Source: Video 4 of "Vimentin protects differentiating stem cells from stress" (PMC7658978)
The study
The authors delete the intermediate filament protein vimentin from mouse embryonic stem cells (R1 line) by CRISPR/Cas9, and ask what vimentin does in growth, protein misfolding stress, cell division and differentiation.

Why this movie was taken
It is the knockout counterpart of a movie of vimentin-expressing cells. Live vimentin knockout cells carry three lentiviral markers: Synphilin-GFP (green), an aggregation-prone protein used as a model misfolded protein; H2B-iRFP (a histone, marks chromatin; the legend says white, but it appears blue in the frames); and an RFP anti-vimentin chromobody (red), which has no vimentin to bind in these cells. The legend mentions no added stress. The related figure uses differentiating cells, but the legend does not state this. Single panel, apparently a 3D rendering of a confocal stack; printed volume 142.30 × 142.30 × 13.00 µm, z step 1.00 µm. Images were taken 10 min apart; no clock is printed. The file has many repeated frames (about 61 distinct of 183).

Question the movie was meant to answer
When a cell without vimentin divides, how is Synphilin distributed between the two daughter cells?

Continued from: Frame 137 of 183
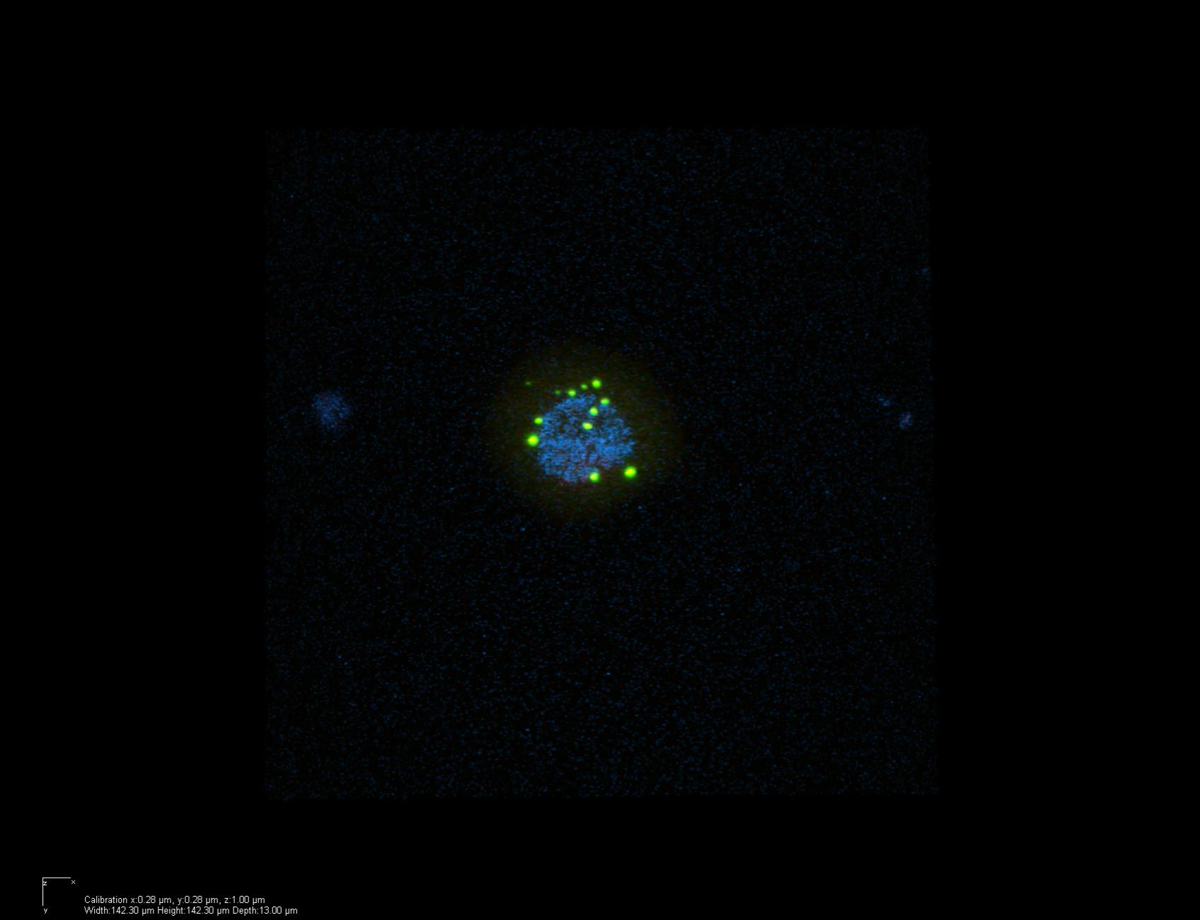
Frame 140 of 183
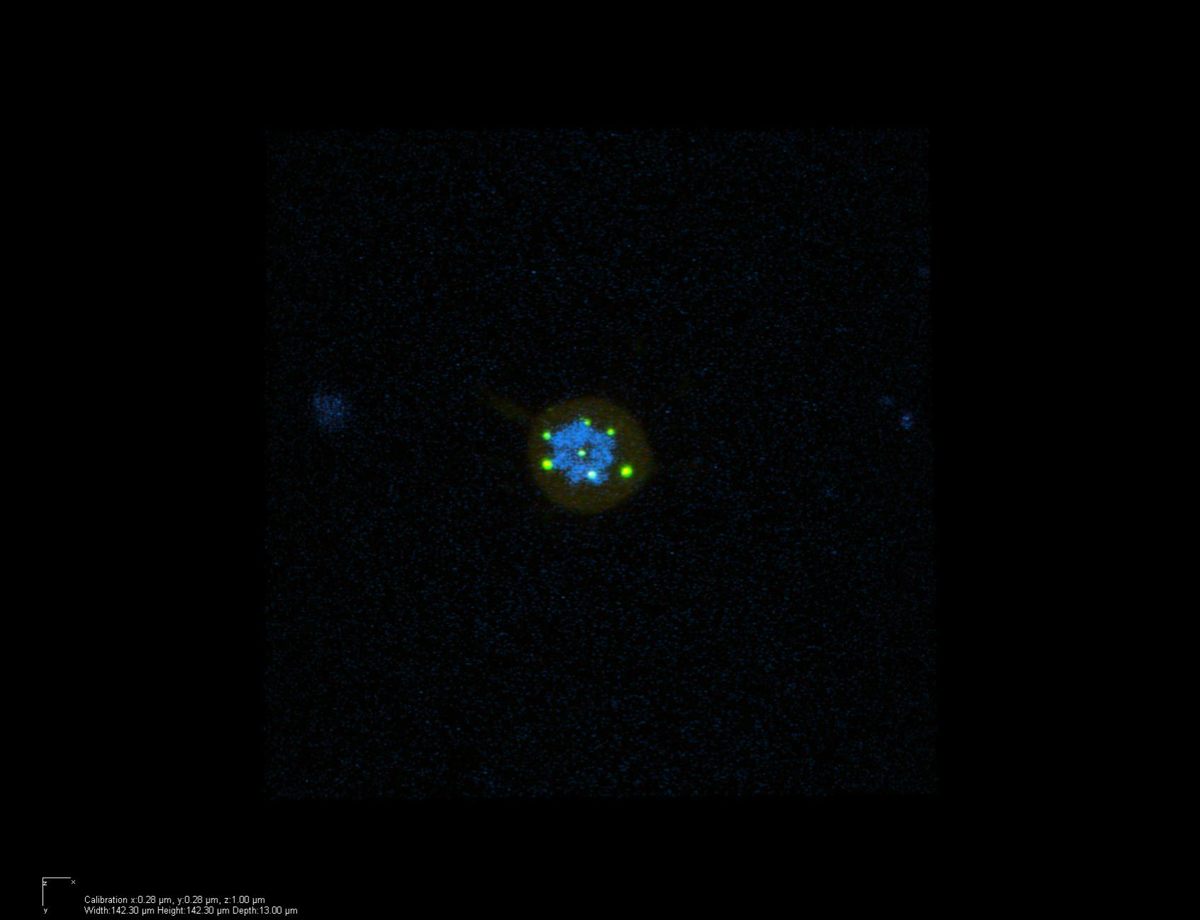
The cell has rounded up and reached prometaphase. Within about 10 minutes its cytoplasm contracts from a diffuse spread about 42 µm wide to a sharply bounded sphere of about 26 µm. In other cells, cortical actomyosin tension and osmotic swelling drive this rounding, making room for the spindle. A thin process left on one side is probably a retraction fibre or a remnant of the spread cell. H2B now marks a denser, lobed mass about 14 µm across, as expected when spindle microtubules gather condensed chromosomes, but no metaphase plate is evident.

Rounding packs the Synphilin foci closer together without joining them. About seven remain distinct, the largest on opposite sides of the chromosomes. The several missing small ones may have fused or dissolved, but some could lie outside the 13 µm imaged depth of this now taller cell. Brighter cytoplasmic signal probably reflects greater thickness. The chromobody patch is gone, supporting its mitotic dispersal.

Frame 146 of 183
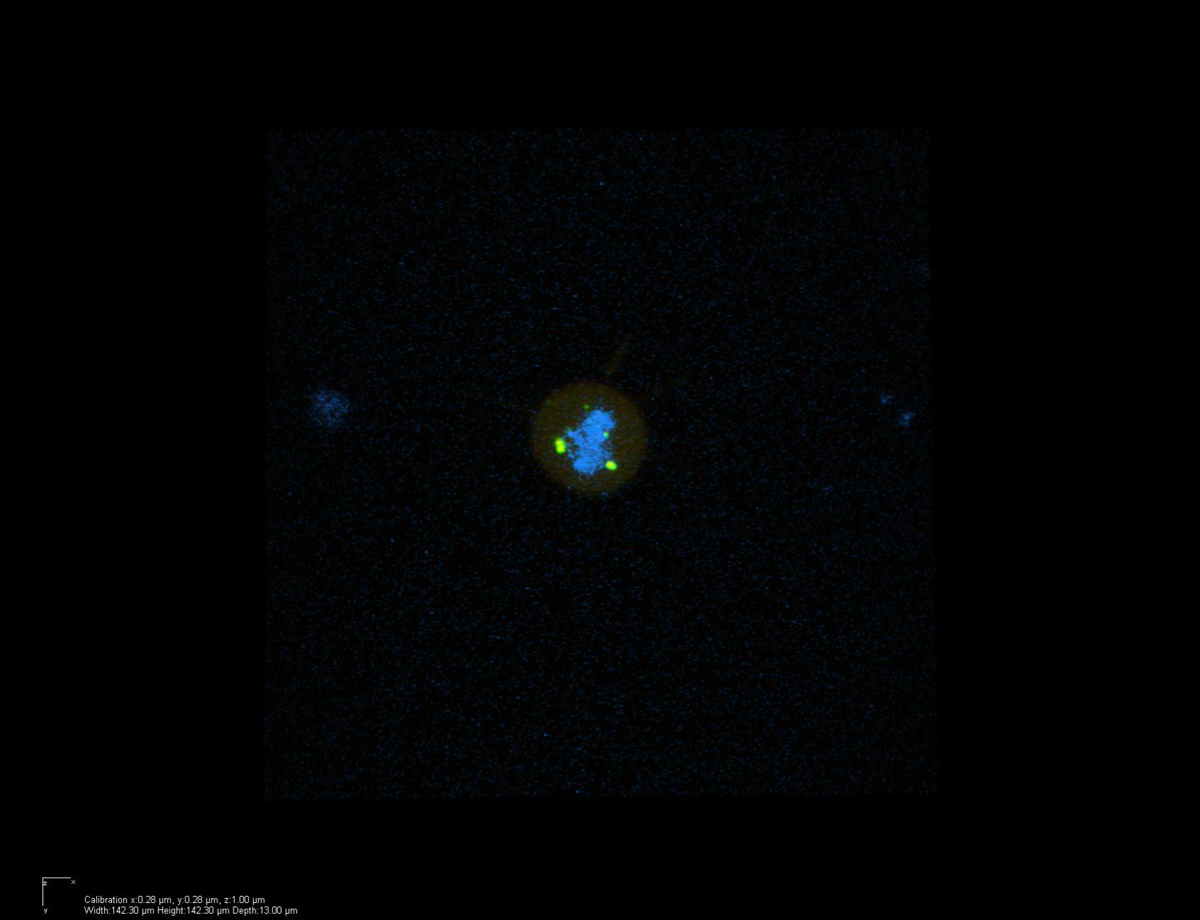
The cell is drawing its chromosomes toward a metaphase plate. Over about 20 minutes the H2B mass changes from a lobed disc about 14 µm across to a ragged bar of roughly 15 by 8 µm, as expected when kinetochore motors and growing microtubules bring chromosomes to the spindle equator. It is still wide and uneven, so this is late prometaphase or a plate seen tilted. Turning of the spindle could also contribute to the narrowing.

Synphilin is becoming concentrated in fewer bright sites. Nine or ten foci are visible midway, so some small ones missing earlier had probably been hidden or outside the imaged depth. Now a touching bright pair lies on one side of the chromosomes and an elongated bright focus on the other, with only a few weak foci elsewhere. Clustering or fusion is likely, but loss from the volume remains possible. If the spindle keeps this axis, both daughters could inherit Synphilin; further movement could change that.

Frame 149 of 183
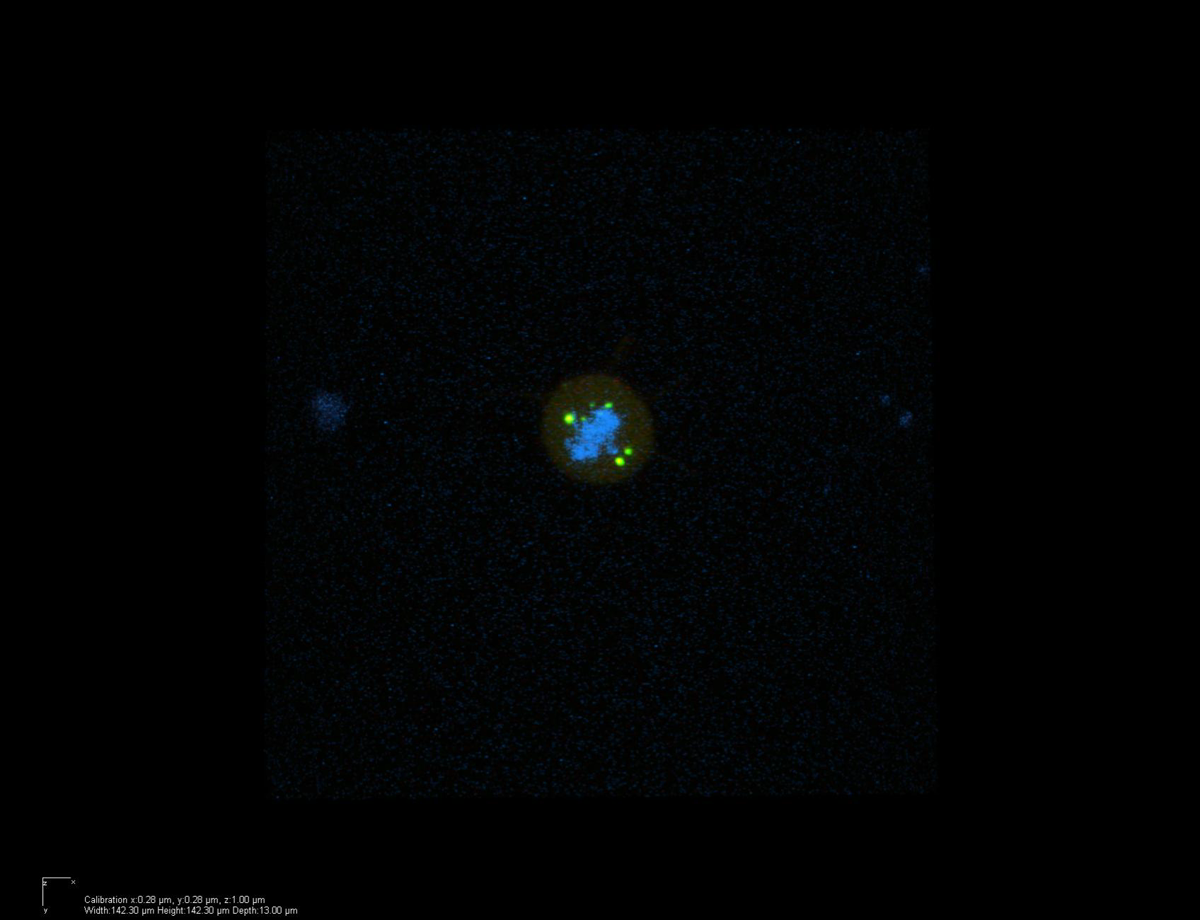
The cell is still aligning its chromosomes, and the spindle appears to be turning. Within 10 minutes the H2B bar keeps its size, about 14 by 7 µm, but swings by roughly 20-30° in the plane. Astral microtubules pulled by cortical dynein can turn spindles this way, though tilting or rotation of the whole rounded cell could contribute. The bar remains ragged and unsplit, so anaphase has not begun.

Synphilin does not move as one rigid set. The touching pair shifts about 4 µm in the same sense as the bar and now looks like a single round focus, by fusion or overlap. The elongated focus opposite barely rotates but resolves into two about 2.6 µm apart, so it was probably two deposits, and the clustering I described was partly superposition. Three smaller foci now lie near the first. With about four foci on one side of the bar and two on the other, this orientation still favours inheritance by both daughters, possibly unequally.

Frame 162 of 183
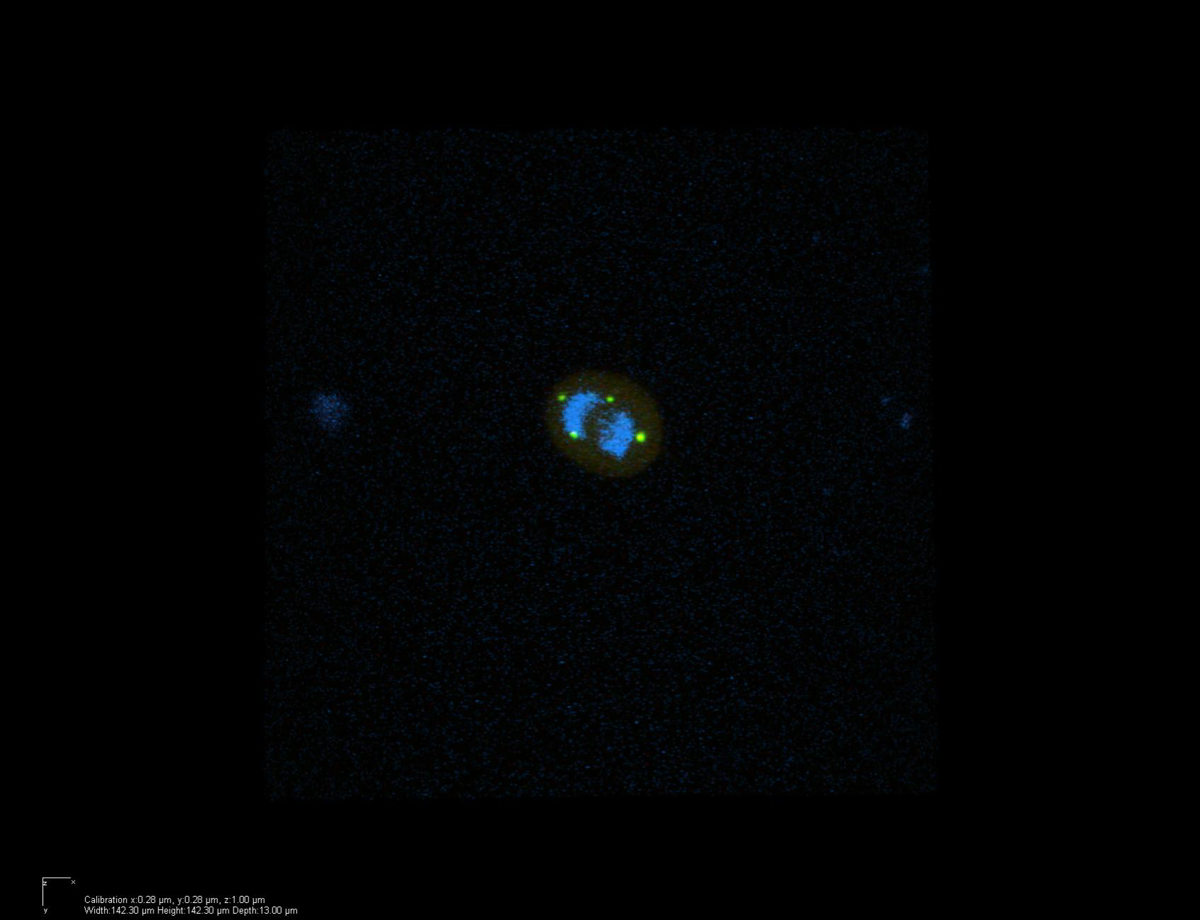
The cell has entered anaphase. Its chromosomes first tighten into a clearer metaphase plate about 14 by 7 µm, but a thin H2B arm reaches a few micrometres from the plate toward a bright Synphilin focus until the last frame before separation. It may be a late-aligning chromosome or a long chromosome arm; nothing shows that the aggregate holds it. The plate swings back by about 35° over 30 minutes, opposite to its earlier turn, so the spindle or cell is rocking, not rotating steadily. Within the last 10 minutes H2B splits into two curved masses about 9 µm apart, along an axis tilted back by roughly 25°, and the cell lengthens along it. This implies that the checkpoint was satisfied and separase cut cohesin; kinetochore microtubule shortening and spindle elongation then pull the chromatids apart. No cleavage furrow is visible yet.

Synphilin foci rearrange as the plate swings, so the earlier four-versus-two count was not fixed. Just before anaphase, two distinct foci lie on each side of the plate, the larger ones farther out, probably toward the poles, and a smaller one overlies it. Now two accompany one chromatid set, the brightest lies poleward of the other, and a fourth sits near the equator. Both daughters are therefore likely to inherit aggregates, with the fourth still unassigned. Foci outside the imaged depth could alter this balance.

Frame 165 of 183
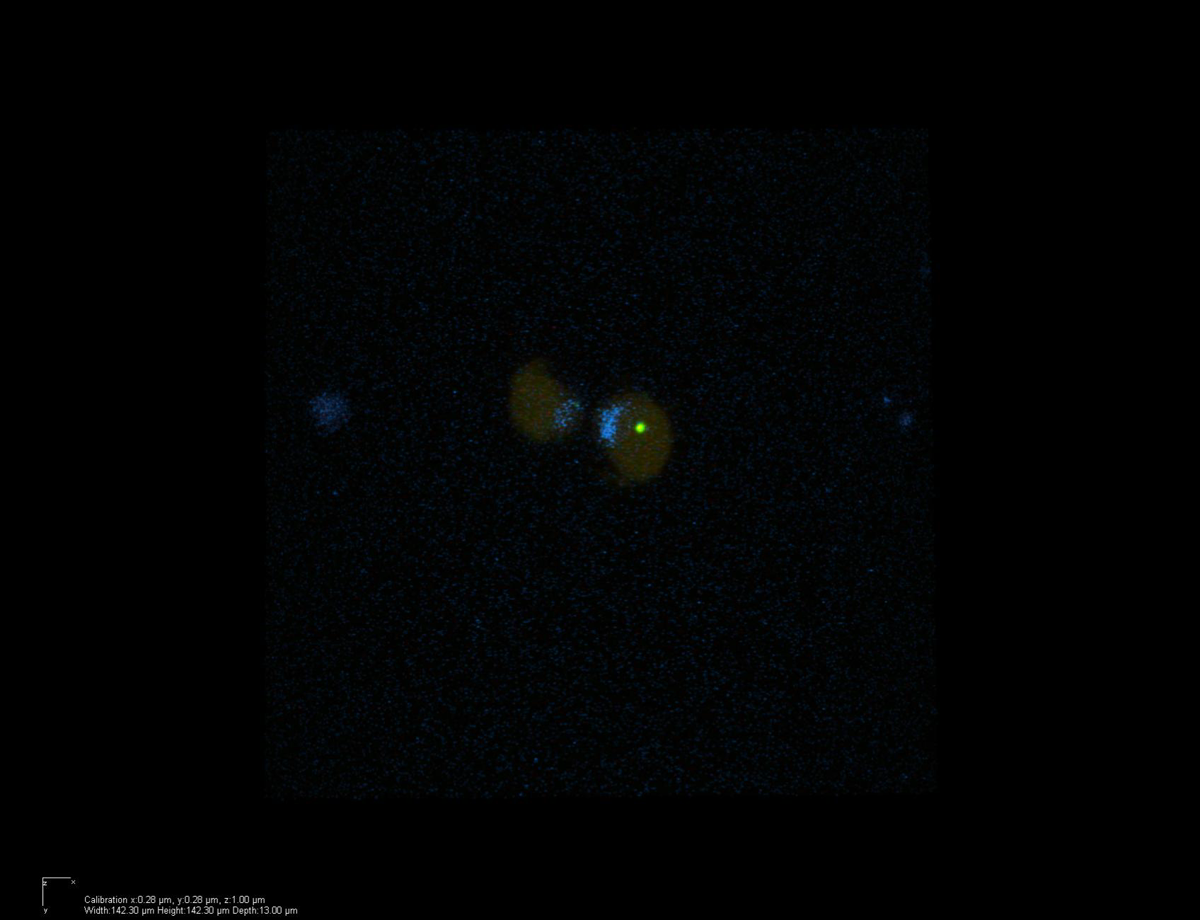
The cell has divided its cytoplasm. Within 10 minutes the elongating anaphase cell becomes two daughters whose bodies lie about 23 µm apart. In other cells, RhoA-driven actomyosin contracts the equator between the chromosome sets. A gap of a few micrometres now separates the daughters, but a thin midbody bridge could be undetected, so abscission cannot be judged.

Synphilin now looks unequal: one daughter keeps the brightest focus, which was on its side at anaphase, while the other shows diffuse signal and at most a faint speck beside its chromatin. Three foci have dropped from clear view. H2B also fades sharply, especially in the daughter without a bright focus, so these rounded cells have probably moved partly outside the 13 µm imaged depth, and the foci with them. Rapid dissolution is less likely. My expectation that both daughters inherit aggregates is neither confirmed nor refuted yet.

The chromatin masses remain only about 10 µm apart, on the daughters' facing sides. Tilting could explain this, or the chromatin may be moving back toward the division site.

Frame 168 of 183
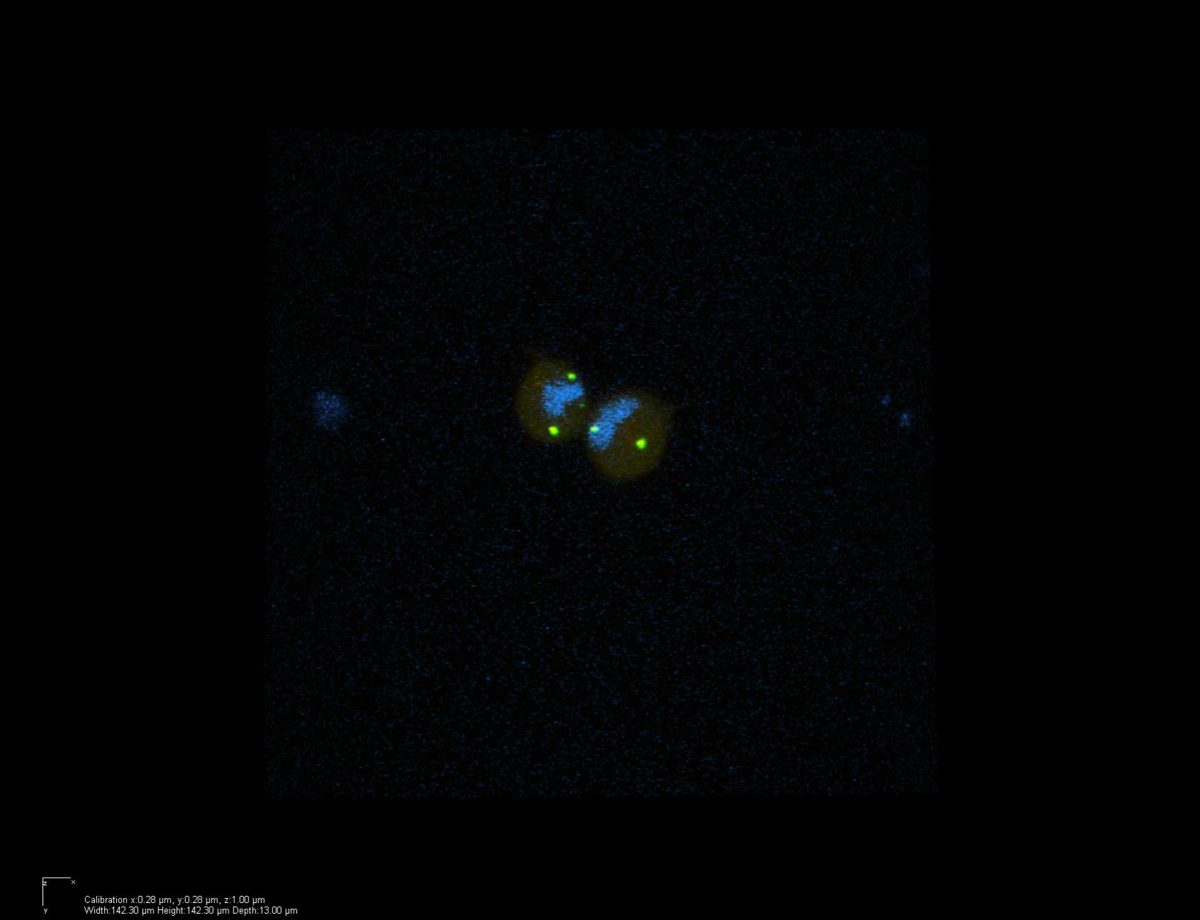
Both daughters now hold Synphilin aggregates, so the division has shared the load instead of leaving one daughter clear. Within 10 minutes each shows two bright foci, and one also has a faint speck near the division site. The H2B signal recovers as the foci reappear, so the inequality I described after cytokinesis was mainly foci lying outside the imaged depth. The two-and-two split fits anaphase: one daughter probably kept its pair, while the other took the brightest focus plus the equatorial one. Probably each deposit simply went with the cytoplasm it occupied; equal numbers need not mean equal mass.

The daughter bodies draw together, from about 22 to 18 µm apart, and now nearly touch, perhaps through re-spreading, adhesion or settling. Their chromatin still forms a compact bar in one and a notched mass in the other, without smooth round nuclei, consistent with telophase. Diffuse Synphilin remains in both, and no chromobody patch has re-formed.

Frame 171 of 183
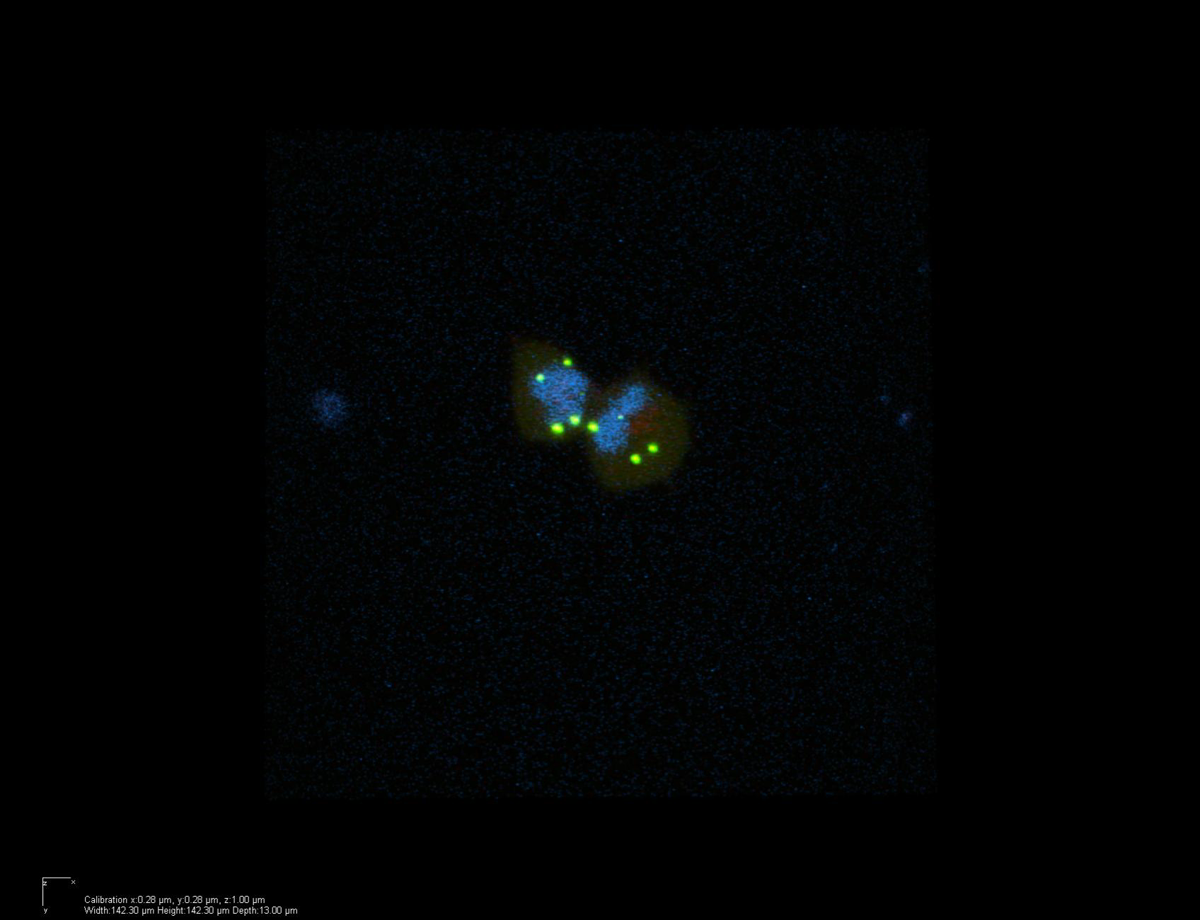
The daughters are leaving mitosis: they flatten and their nuclei begin to rebuild. Within 10 minutes both bodies broaden and become angular, the larger growing from about 20 to 25 µm in mean diameter and the smaller from about 18 to 21 µm, as expected when cortical tension falls and adhesions re-form. H2B spreads into a wider, smoother mass in one daughter, suggesting decondensation, while the other keeps an elongated, notched nucleus.

The visible Synphilin load nearly doubles, to four bright foci in one daughter and three plus a small one in the other. Such bright deposits probably did not form this fast; flattening has more likely brought inherited foci into the imaged depth. The two-and-two split I described was therefore an undercount, and my matching to the anaphase foci is unreliable. Sharing between both daughters still holds, with similar numbers.

A weak chromobody patch re-forms beside the chromatin in the larger daughter, on the side away from its sister, perhaps near the centrosome and reassembling Golgi. No bright Synphilin focus gathers there.

